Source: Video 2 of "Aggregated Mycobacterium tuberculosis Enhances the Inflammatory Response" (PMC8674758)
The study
The authors infect human macrophages, grown from blood monocytes of healthy donors with GM-CSF, with single or aggregated Mtb, and examine how the macrophages respond. One part asks whether the bacteria in an aggregate need to be alive to affect macrophage survival.

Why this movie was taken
It is the heat-killed condition, paired with Supplementary Movie 1 (live aggregates). The Mtb (H37Rv strain expressing mCherry) were heated at 80°C for 20 min before being added. Single panel: grey is transmitted light (phase contrast), red is the mCherry-labelled Mtb aggregates, green is DRAQ7, a dye in the medium that enters cells only when the plasma membrane has lost its integrity, and so marks dead cells. One image every 10 min; the printed clock (hh:mm) runs from 0:10 to 24:00. The paper does not state how clock zero relates to the moment bacteria were added. Scale bar 20 µm.

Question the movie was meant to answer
What happens over 24 h to a macrophage exposed to heat-killed Mtb aggregates, and does its membrane stay intact or not?

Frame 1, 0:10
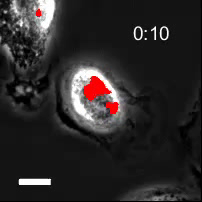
A human monocyte-derived macrophage at the centre already carries a heavy load of heat-killed Mtb, and its plasma membrane is still intact. Macrophages recognise mycobacterial surface lipids and sugars through pattern-recognition and phagocytic receptors, push actin-driven membrane around the particle, and deliver the phagosome to acidic, hydrolase-rich lysosomes. Live Mtb can resist this by blocking phagosome maturation and damaging membranes through its ESX-1 secretion system. Heating should abolish active secretion and growth but leave much of the waxy, lipid-rich wall, so the experiment separates the burden of a large, indigestible clump from what living bacteria do. The mCherry signal reports where bacterial material is, not viability.

The larger aggregate is roughly 15 µm across, a sizeable fraction of a cell body about 40 µm long, and a second clump lies near the cell margin. Both overlap the cell, but a single projected view cannot prove that they are fully internalised. The macrophage is compact and thick, with a bright phase rim, while thin skirts and processes around it suggest it is still attached. A granular neighbour holds only a small piece of bacterial material. No DRAQ7 signal appears in any cell, so none has detectably lost membrane integrity yet.

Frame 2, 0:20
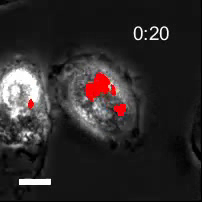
The macrophage has gone from compact to spread, an active change showing that its cytoskeleton still works despite the bacterial load. Its thick, refractile rim has faded, its body has broadened and lengthened to roughly 50 µm, and irregular, ruffle-like margins surround it. Actin polymerisation at the edge and new adhesion to the substrate probably drive this flattening.

The granular neighbour, if it is the same cell with its single small bacterial piece, has shifted by nearly 60 µm relative to the loaded macrophage. A blurred stationary shadow beside the loaded cell moves only about 7 µm relative to it over the same step, so most of this displacement probably belongs to the neighbour. That is fast for macrophages, though a long cell can also carry its cargo along its own body. Both large clumps stayed with their macrophage, so they are firmly bound or, more likely, internalised. They sit slightly farther apart, as expected in a flattening cell. A sliver beside the larger clump may be a tilted or loosened part of it rather than digestion. DRAQ7 remains absent, so membranes still exclude it.

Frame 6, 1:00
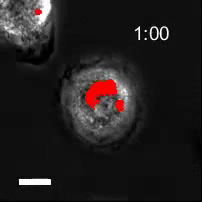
The macrophage is drawing its long axis in and settling into a nearly circular, well-spread shape, about 45–50 µm across, with its bacterial load gathered around the cell centre. Most of the rounding happens within the first 10–20 minutes. The thin peripheral skirt keeps changing afterwards, so cortical tension and actin-driven protrusion are probably in balance, and this is not the shrinking or blebbing of a dying cell.

The larger aggregate bends into an arc around a paler central zone, possibly the nucleus, and the smaller clump comes about 5 µm closer. Dynein could be pulling phagosomes toward the microtubule-organising centre, but cell rounding alone could also pack them together. The sliver rejoins the main aggregate, which supports tilt or loose attachment over digestion.

A neighbour carrying a small bacterial piece elongates, leaves view and appears to return; both cells hold their cargo through these movements. DRAQ7 is still absent, so their membranes remain intact.

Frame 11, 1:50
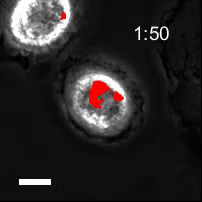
The macrophage gathers its thick cytoplasm inward while keeping a thin, adherent skirt, so it is remodelling rather than detaching. Its granular body narrows gradually from about 45 to 35–40 µm and gains a bright phase rim, first as separate thick patches at 1:30 and then as a nearly closed ring, yet the outer margin still spans roughly 50 µm. Dark-edged lamellae shift from one side to another, suggesting that actin protrusion continues while actomyosin probably draws in the cell body. The lightly loaded neighbour also becomes rounder and brighter-rimmed, so this shape is not specific to a heavy bacterial burden, although a focus shift could add to the brightness in both cells.

The larger aggregate keeps its curve around the paler central zone, fitting a nucleus that constrains where it can sit. Its footprint shrinks unevenly from about 195 to 135 µm², with the largest drop by 1:20 and another in the last 10 minutes as one arm shortens. It also turns and swings in the thickening cell, so tilting or compaction is likelier than digestion at such speed. A very flat cell margin appears nearby, with no mCherry in view. No cell shows DRAQ7, so the membrane barrier still holds.

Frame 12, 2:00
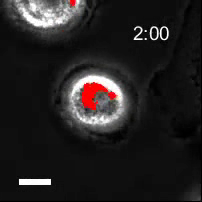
The macrophage continues to pile its cytoplasm into a compact dome while staying spread at its base. The width of its thick body barely changes in these 10 minutes, but the rim brightens and closes all the way round the cell, which becomes almost circular, while the skirt still spans about 50 µm. This is mostly thickening at constant width. The ragged, dark-edged lamellae seen 10 minutes ago give way to a smoother margin, so ruffling has probably quietened while cortical actomyosin tension persists.

The larger aggregate regains its missing arm and now curves further around the pale, probably nuclear, zone until it meets the smaller clump. This reappearance supports the earlier tilting or compaction reading over digestion, and heat-killed bacteria cannot have regrown it. Thickening has probably packed the two cargoes together, though one view cannot tell contact or phagosome fusion from overlap.

The lightly loaded neighbour's cargo ends up about 5 µm farther off, and the flat cell's edge reaches toward the macrophage's skirt. DRAQ7 remains absent, so compaction is occurring behind an intact membrane.

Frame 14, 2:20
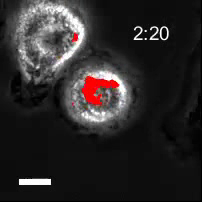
The lightly loaded neighbour has polarised and the gap to the heavily loaded macrophage has closed. A thin, dark, ruffling lamella appears on one side by 2:10, before the rounded body becomes teardrop-shaped behind it, the order expected when actin protrusion precedes contraction of the cell body. Its bacterial cargo shifts about 7 µm and then 17 µm in successive 10-minute steps. The flat cell's edge shifts in roughly the same direction, so part of this motion may belong to the loaded macrophage, with the view following it.

The loaded macrophage is relaxing: its thick body broadens from about 35 to 39 µm and its bright rim weakens, while the skirt persists. Its dome was therefore reversible, arguing against irreversible shrinkage. The two cargoes become continuous by 2:10 and remain so, strengthening the case for packing together, though overlap remains possible. Neither macrophage shows DRAQ7, so both membranes still hold.

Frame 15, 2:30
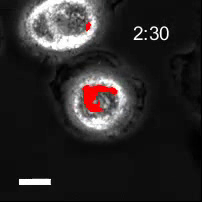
The lightly loaded neighbour abandons its protrusion and pulls back, so its polarity was short-lived. The dark ruffling lamella and the tapered cytoplasm behind it are gone, and the cell has become a compact oval with a thick, refractile rim facing the loaded macrophage. Actomyosin contraction probably followed loss of adhesion at that edge. Its cargo ends up about 9 µm farther from the macrophage's aggregate, moving with its host. Contact-induced repulsion is possible, but spontaneous retraction would look the same.

The loaded macrophage resumes ruffling: dark-edged lamellae now surround much of its thick body, including the side facing the neighbour, and the skirt widens from about 52 to nearly 60 µm. The thick body tightens again slightly and its rim regains brightness, so the relaxation seen at 2:20 does not continue there; protrusion is confined to the thin periphery.

The bacterial mass keeps its curved shape around the pale, probably nuclear, zone. DRAQ7 remains absent from both cells.

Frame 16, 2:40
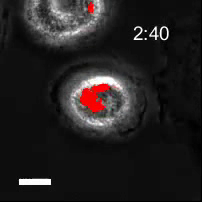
The two macrophages separate further as the lightly loaded neighbour relaxes from its retraction. Its thick rim loses refractility and its visible body broadens from about 45 to 50 µm, suggesting that contraction is easing and the cell is flattening again, although focus may contribute. Its cargo moves about 12 µm farther from the loaded macrophage, but its facing edge withdraws only about 4 µm, so reshaping or internal movement probably adds to whole-cell displacement.

The loaded macrophage quietens its ruffling toward that neighbour: a smoother, shallow skirt replaces the folded lamellae, while dark edges persist on other sides. Its thick body turns slightly oval, with the brightest rim toward the neighbour, perhaps from local thickening. The loss of contact could explain this, but ruffling has already come and gone spontaneously.

The bacterial mass stays connected but develops a notch at its bend and a shorter arm, consistent with shifting or tilting. The flat cell's edge advances to within roughly 7 µm of the skirt. DRAQ7 remains absent.

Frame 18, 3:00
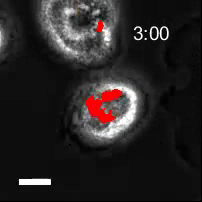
The loaded macrophage breaks its symmetry: after staying nearly round at 2:50, its thick, refractile cytoplasm forms a crescent on the side facing the flat cell, while the opposite side thins and ruffles. This may be early polarisation, with actin protrusion on the thin side and actomyosin gathering the rest. The flat cell's edge meets the skirt at 2:50 and lies about 5 µm away by 3:00, so contact-triggered retraction is plausible, though both cells also reshape without contact.

The lightly loaded neighbour now returns, its cargo closing from about 56 to 50 µm from the aggregate and its margin nearly reaching the skirt. Its departure after 2:20 was therefore not lasting avoidance.

The bacterial arc opens around the pale, probably nuclear, zone, and the smaller clump joins it only through a narrow bridge. This favours two cargoes packed side by side over fusion into one mass. DRAQ7 remains absent from all the cells, so this is remodelling behind intact membranes.

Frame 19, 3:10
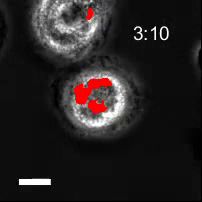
The loaded macrophage abandons its brief polarity and spreads symmetrically again. Its crescent of thick cytoplasm redistributes into a nearly complete ring about 33 µm across, though it stays thickest on the side that faced the flat cell, and a thin skirt spans roughly 55 µm all round. Protrusion and contraction have probably returned to balance, so the 3:00 asymmetry was not the start of sustained migration. The flat cell's edge is no longer visible, so it has probably retracted.

Both cargo-bearing macrophages shift about 10 µm in the same direction while their cargoes stay about 50 µm apart, suggesting shared displacement or view movement. The neighbour's margin flattens toward the loaded cell until their thin edges touch or overlap.

The lower arm of the bacterial mass separates by about 2 µm near the notch seen at 2:40, while the other two pieces join more broadly. This weakens my 3:00 inference about two discrete cargoes: the mass may be several loosely associated pieces, or tilting may have hidden a thin bridge. DRAQ7 remains absent.

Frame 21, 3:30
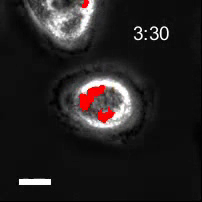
The loaded macrophage thickens its cytoplasm into a dome again while staying spread at the base. The width of the thick body falls by only about 1 µm, but its rim becomes smoother and more refractile on most sides, and the dark-edged skirt still spans 50–57 µm. Cortical actomyosin is probably raising the centre, as at 2:00, which proved reversible.

The bacterial load continues to part. The lower piece moves away from the rest in steps, from a gap of about 1–2 µm to 3–4 and then 6 µm, which supports separate pieces over a hidden bridge. The pieces now lie on opposite flanks of the pale, probably nuclear, zone, so crowding around the nucleus or independent phagosome transport could separate them. The upper pieces stay joined; their smaller outline by 3:30 is more likely tilt than digestion.

The neighbour withdraws, mostly in the last 10 minutes, and tapers toward the loaded cell. Its cargo moves from about 50 to 60 µm away, so contact was again transient. DRAQ7 remains absent.

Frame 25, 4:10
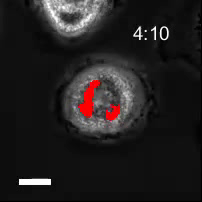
The loaded macrophage reverses its dome and spreads again, confirming that the 3:30 contraction was a temporary state. The thick, refractile rim holds until 3:40, then fades first on one flank while the opposite flank stays thick. By 4:10 the granular cytoplasm, about 32 µm across at the start, forms a broad, nearly round sheet of 45–50 µm. Easing actomyosin tension and renewed actin protrusion probably drive this. The flat cell's edge returns and approaches the thicker flank without visibly touching it, so such asymmetry may not need contact, which weakens the contact explanation I offered at 3:00.

As the cell flattens, the upper bacterial pieces swing into a longer, straighter band along one side of the pale, probably nuclear, zone. The lower piece stays opposite, with a final gap of about 8 µm, so the cargoes are probably carried by cytoplasmic rearrangement around the nucleus.

The neighbour returns briefly at 3:50, then withdraws, taking its cargo out of view. DRAQ7 remains absent.

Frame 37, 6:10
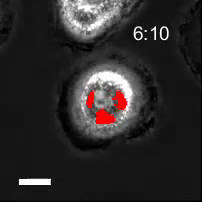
The loaded macrophage contracts its thick cytoplasm and holds a polarised shape for longer than before. From the broad sheet at 4:10, granular cytoplasm gathers into a dome about 31 µm wide. A thick crescent first forms beside the lower bacterial piece by 4:30, then shifts to the side facing the neighbour and stays there from about 5:10. Dark-edged lamellae spread on the other sides, and the skirt reaches about 60 µm, so actomyosin is probably piling up the cell body while actin still protrudes elsewhere.

The long band of bacteria splits by 5:10, nearly rejoins at 5:30, then parts, leaving three clusters around the pale, probably nuclear, zone. They circulate around it in the same direction as the crescent, suggesting cytoplasmic rotation or coordinated phagosome transport. The smallest cluster's narrowing may be tilt rather than digestion.

The neighbour returns with cargo at 5:10, and its thin margin remains near the skirt. DRAQ7 stays absent after six hours on the clock, so the fragmenting load has not detectably breached the membrane.

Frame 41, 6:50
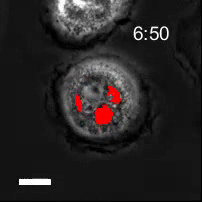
The loaded macrophage relaxes out of its polarised dome and flattens, so this longer-held state was also reversible. Its thick crescent thins steadily on the side facing the neighbour while the granular body broadens from about 31 to 48 µm, and dark-edged lamellae persist around it. Falling cortical actomyosin tension with continued adhesion probably lets the cytoplasm spread. The neighbour's rim also dims as dark lamellae widen along its facing margin; a focus shift could contribute to both.

Flattening exposes small vesicle-like bodies and a dark spot about 4 µm wide within the pale zone, probably a nucleolus, which strengthens the nuclear interpretation. The smallest bacterial cluster moves outward, ending about 17 instead of 14 µm from the lower one, while the other two keep their spacing. Spreading cytoplasm probably carries it; the coordinated circulation seen earlier does not clearly continue.

DRAQ7 does not accumulate in the nucleus, so the membrane remains intact.

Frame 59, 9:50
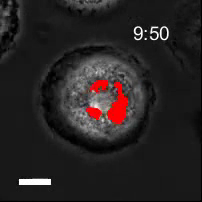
The loaded macrophage stays broadly spread for three hours instead of returning to a bright dome, suggesting that adhesion and actin protrusion now prevail over contraction. Its granular body narrows slightly at first, then broadens to about 50 µm, and by 9:50 a smoother skirt spans 65–70 µm. The spread form persists as the neighbour retracts and mostly leaves view.

All three bacterial clusters shift the same way around the cell centre as the nucleus becomes more central. This revives the coordinated circulation I doubted at 6:50; cytoplasmic flow, phagosome transport or nuclear repositioning could drive it. The narrow cluster's outline thickens from about 30 to 50 µm² by 7:00, thins again and then recovers, supporting tilt over digestion.

The largest cluster grows a side arm from about 7:40 and lengthens from about 13 to 27 µm, and the whole mCherry footprint rises by about half, from 200 to 300 µm². Dead bacteria cannot grow, so the mass probably unfolds and spreads flat, tilts, or joins a strand from the adjacent cluster. DRAQ7 remains absent, so the membrane still excludes it after nearly ten hours on the clock.

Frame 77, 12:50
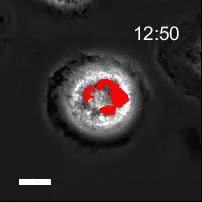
The loaded macrophage gathers its granular cytoplasm back around the nucleus, so the spread state at 9:50 was long-lived but not a lasting shift in balance. The bright region thickens unevenly, on one flank by 10:50 and the opposite flank by 12:20, while the body is briefly oval. It closes into a refractile ring about 38 µm across only in the last half hour. The skirt contracts more modestly, from about 70 to 60–64 µm, and keeps dark, irregular edges, as expected if actomyosin raises the centre while peripheral adhesion holds.

The three bacterial clusters circulate gradually around the nucleus in one direction, the two smaller ones by about 60°. This strengthens coordinated rotation of nucleus and surrounding cytoplasm, or shared microtubule-based transport, over independent drift. The largest cluster's arm bends over the nucleus, and the lower cluster closes its gap until they touch or overlap by 12:20, so most of the nucleus is encircled.

A flat neighbour advances without clear contact. DRAQ7 remains absent, so the membrane holds despite this crowding.

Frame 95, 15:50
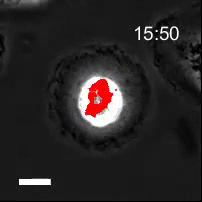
The loaded macrophage cycles through spreading and contraction faster than before, then pulls its thick cytoplasm into its tightest dome so far. It flattens by 13:20, piles up on one flank by 13:50, relaxes, then shifts the thick crescent to other flanks. In the last half hour it closes into a smooth, highly refractile body about 28 by 32 µm. The skirt still spans about 63–65 µm with ragged lamellae, so central actomyosin contraction with persistent adhesion is likelier than detachment or death.

Until 15:20 the bacterial clusters keep circulating around the nucleus in one direction, by roughly 50–80°. The largest cluster's arm comes away and lies against the smaller cluster by 14:20, favouring an exchanged strand over an unfolding one. Contraction then packs the load into a ring, leaving only a small pale gap; the clusters probably overlie much of the nucleus.

No DRAQ7 signal is visible, although the saturated dome could mask a weak one, so there is no sign of membrane failure.

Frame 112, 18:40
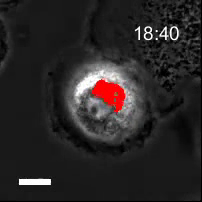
The loaded macrophage holds its tight dome for more than two hours, then flattens within the last half hour, so even its strongest contraction was reversible. The thick body stays about 28–33 µm across until 18:10, apart from a brief softening of one flank around 16:30–16:50, then spreads to 45–49 µm while a thick crescent remains. Relaxing cortical actomyosin over a still-adherent base probably explains this.

The bacterial ring opens into separate clumps by 16:10. The lower clump keeps turning around the nucleus in the earlier direction, but between 17:00 and 17:10 the largest one swings back by roughly 60°. They converge on the side facing the neighbour into a compact mass about 22 µm across, uncovering the nucleus and its probable nucleolus. Opposite movements argue against rigid rotation of the whole cell centre at this stage; separate phagosome transport or nuclear repositioning fits better. The footprint drops by about a third in that single 10-minute step, so overlap explains it better than digestion.

A large flat, granular neighbour reaches the skirt by 17:10–17:40, and their margins then touch or overlap without either cell withdrawing, which weakens contact repulsion.

The exposed nucleus shows no DRAQ7, resolving my doubt about masking at 15:50.

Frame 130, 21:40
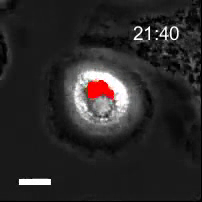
The loaded macrophage completes another contraction–relaxation cycle and starts a new contraction, so its cytoskeleton remains responsive late in the recording. By 19:10 the thick cytoplasm closes into a bright oval about 30 by 36 µm. It then opens first on the side away from the bacteria, flattens to about 50 µm by 20:40, and regathers into a 33–35 µm ring in the last half hour. The ruffled skirt persists throughout, as expected if actomyosin tension cycles above an adherent base.

The bacterial load stays on one side of the nucleus, shifting only modestly around it, so the earlier circulation has largely stalled. Spreading draws it into two lobes, nearly parted at 21:10, and contraction packs them together again, so cell shape probably sets much of their spacing.

The granular neighbour remains alongside, and its thin margin extends around the macrophage's flank, further weakening contact repulsion. The nucleus, clearly exposed with its probable nucleolus at 21:10, shows no DRAQ7, so the membrane still holds.

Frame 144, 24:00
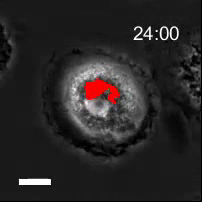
The heavily loaded macrophage relaxes again and ends the recording alive and well spread, still remodelling after a day on the clock. Its thick ring opens by 22:00 and flattens into a broad oval by 22:30. A thick crescent gathers on the neighbour-facing flank at 23:10 but disperses by 23:40, leaving a granular body about 50 µm across within a ruffled skirt of roughly 70–75 µm. Local actomyosin contraction over an adherent base probably explains this. The granular neighbour tapers toward the macrophage, then withdraws.

The two bacterial lobes part, rejoin and part while the cell is spread, then reconnect as an arc by 23:40. This weakens my 21:40 claim that cell shape sets much of their spacing; phagosome movement or tilt must contribute. The mCherry footprint ends near 190 µm², about where it began and well below its mid-recording peak of about 300 µm². Since overlap alone moves it that much, the area neither shows nor excludes digestion.

The exposed nucleus never fills with DRAQ7. This macrophage therefore tolerated a large heat-killed burden without detectable membrane failure. One cell cannot establish how often that happens, and attributing survival to bacterial killing requires the live condition.

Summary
Phagocytes must hold engulfed material behind intact membranes while they keep moving and try to degrade it. At 0:10 this human macrophage already carries a heat-killed Mtb load spanning much of its body, so uptake itself was not recorded. For 24 h its thick cytoplasm repeatedly gathers into a refractile dome (3:30, 15:50, 19:10) and flattens again (4:10, 9:50, 18:40, 24:00), while a thin, ruffling skirt stays attached. Cycling actomyosin tension above an adherent base probably drives this. The skirt widens from about 50 µm early on to 65–70 µm by 9:50 and, after modest dips, 70–75 µm at the end.

The load joins, parts into three clusters by 6:10, and circulates around the nucleus in one direction until about 16:30. At 17:10 its largest piece swings back and the clumps gather on one side. Dead bacteria cannot grow, so the rise and fall in footprint (about 200, 300, then 190 µm²) mostly reflects spreading, tilt and overlap. Neighbours touch, withdraw or linger without visible harm. DRAQ7 never fills the nucleus, so the cell kept its membrane barrier throughout.

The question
The macrophage survives with its membrane intact and its cytoskeleton active. The movie answers this clearly for this one cell over the 24 h clock. The strongest evidence comes when flattening exposes the nucleus (6:50, 9:50, 18:40, 21:10, 24:00): it never fills with DRAQ7, and the cell is well spread at the end. The dye does report death in this assay: in the paired live movie it enters the nucleus from about 12:00 as that macrophage shrinks.

The broader question is answered only partly. One cell per condition gives no survival frequency, and later death is unexamined. The live cell also began with a larger load (about 340 against 230 µm²), which matters because death rises with the size of live aggregates (PMC5319838). Viability needs matched loads and population counts. If it is decisive, ESX-1-dependent contact damage to membranes is one known candidate (PMC7210277).

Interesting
1. The cell domes and flattens repeatedly without dying. This could be intrinsic actomyosin cycling or a response to indigestible cargo. I am confident of the cycles, not their cause. Compare uninfected, bead-loaded and Mtb-loaded cells with a myosin reporter, then inhibit ROCK or myosin II.

2. The clusters circulate around the nucleus for hours, then converge from opposite directions on one side. Nuclear rotation or cytoplasmic flow could explain the first phase; convergence suggests separate transport, and dynein is known to carry large phagosomes toward the nucleus (PMC5719076). I am moderately sure of the movement, though overlap confuses it. Track nucleus, centrosome and phagosomes in 3D, with nocodazole or dynein inhibition.

3. The bacterial mass loosens and regroups, yet its mCherry footprint ends where it began. It may occupy several phagosomes that resist digestion, but mCherry fluorescence persists in lysosomes (PMC3931630) and the display is flat, hiding intensity changes. I am fairly sure of the rearrangement and unsure about digestion. Use LAMP1 and acidity markers, raw intensities and electron microscopy.

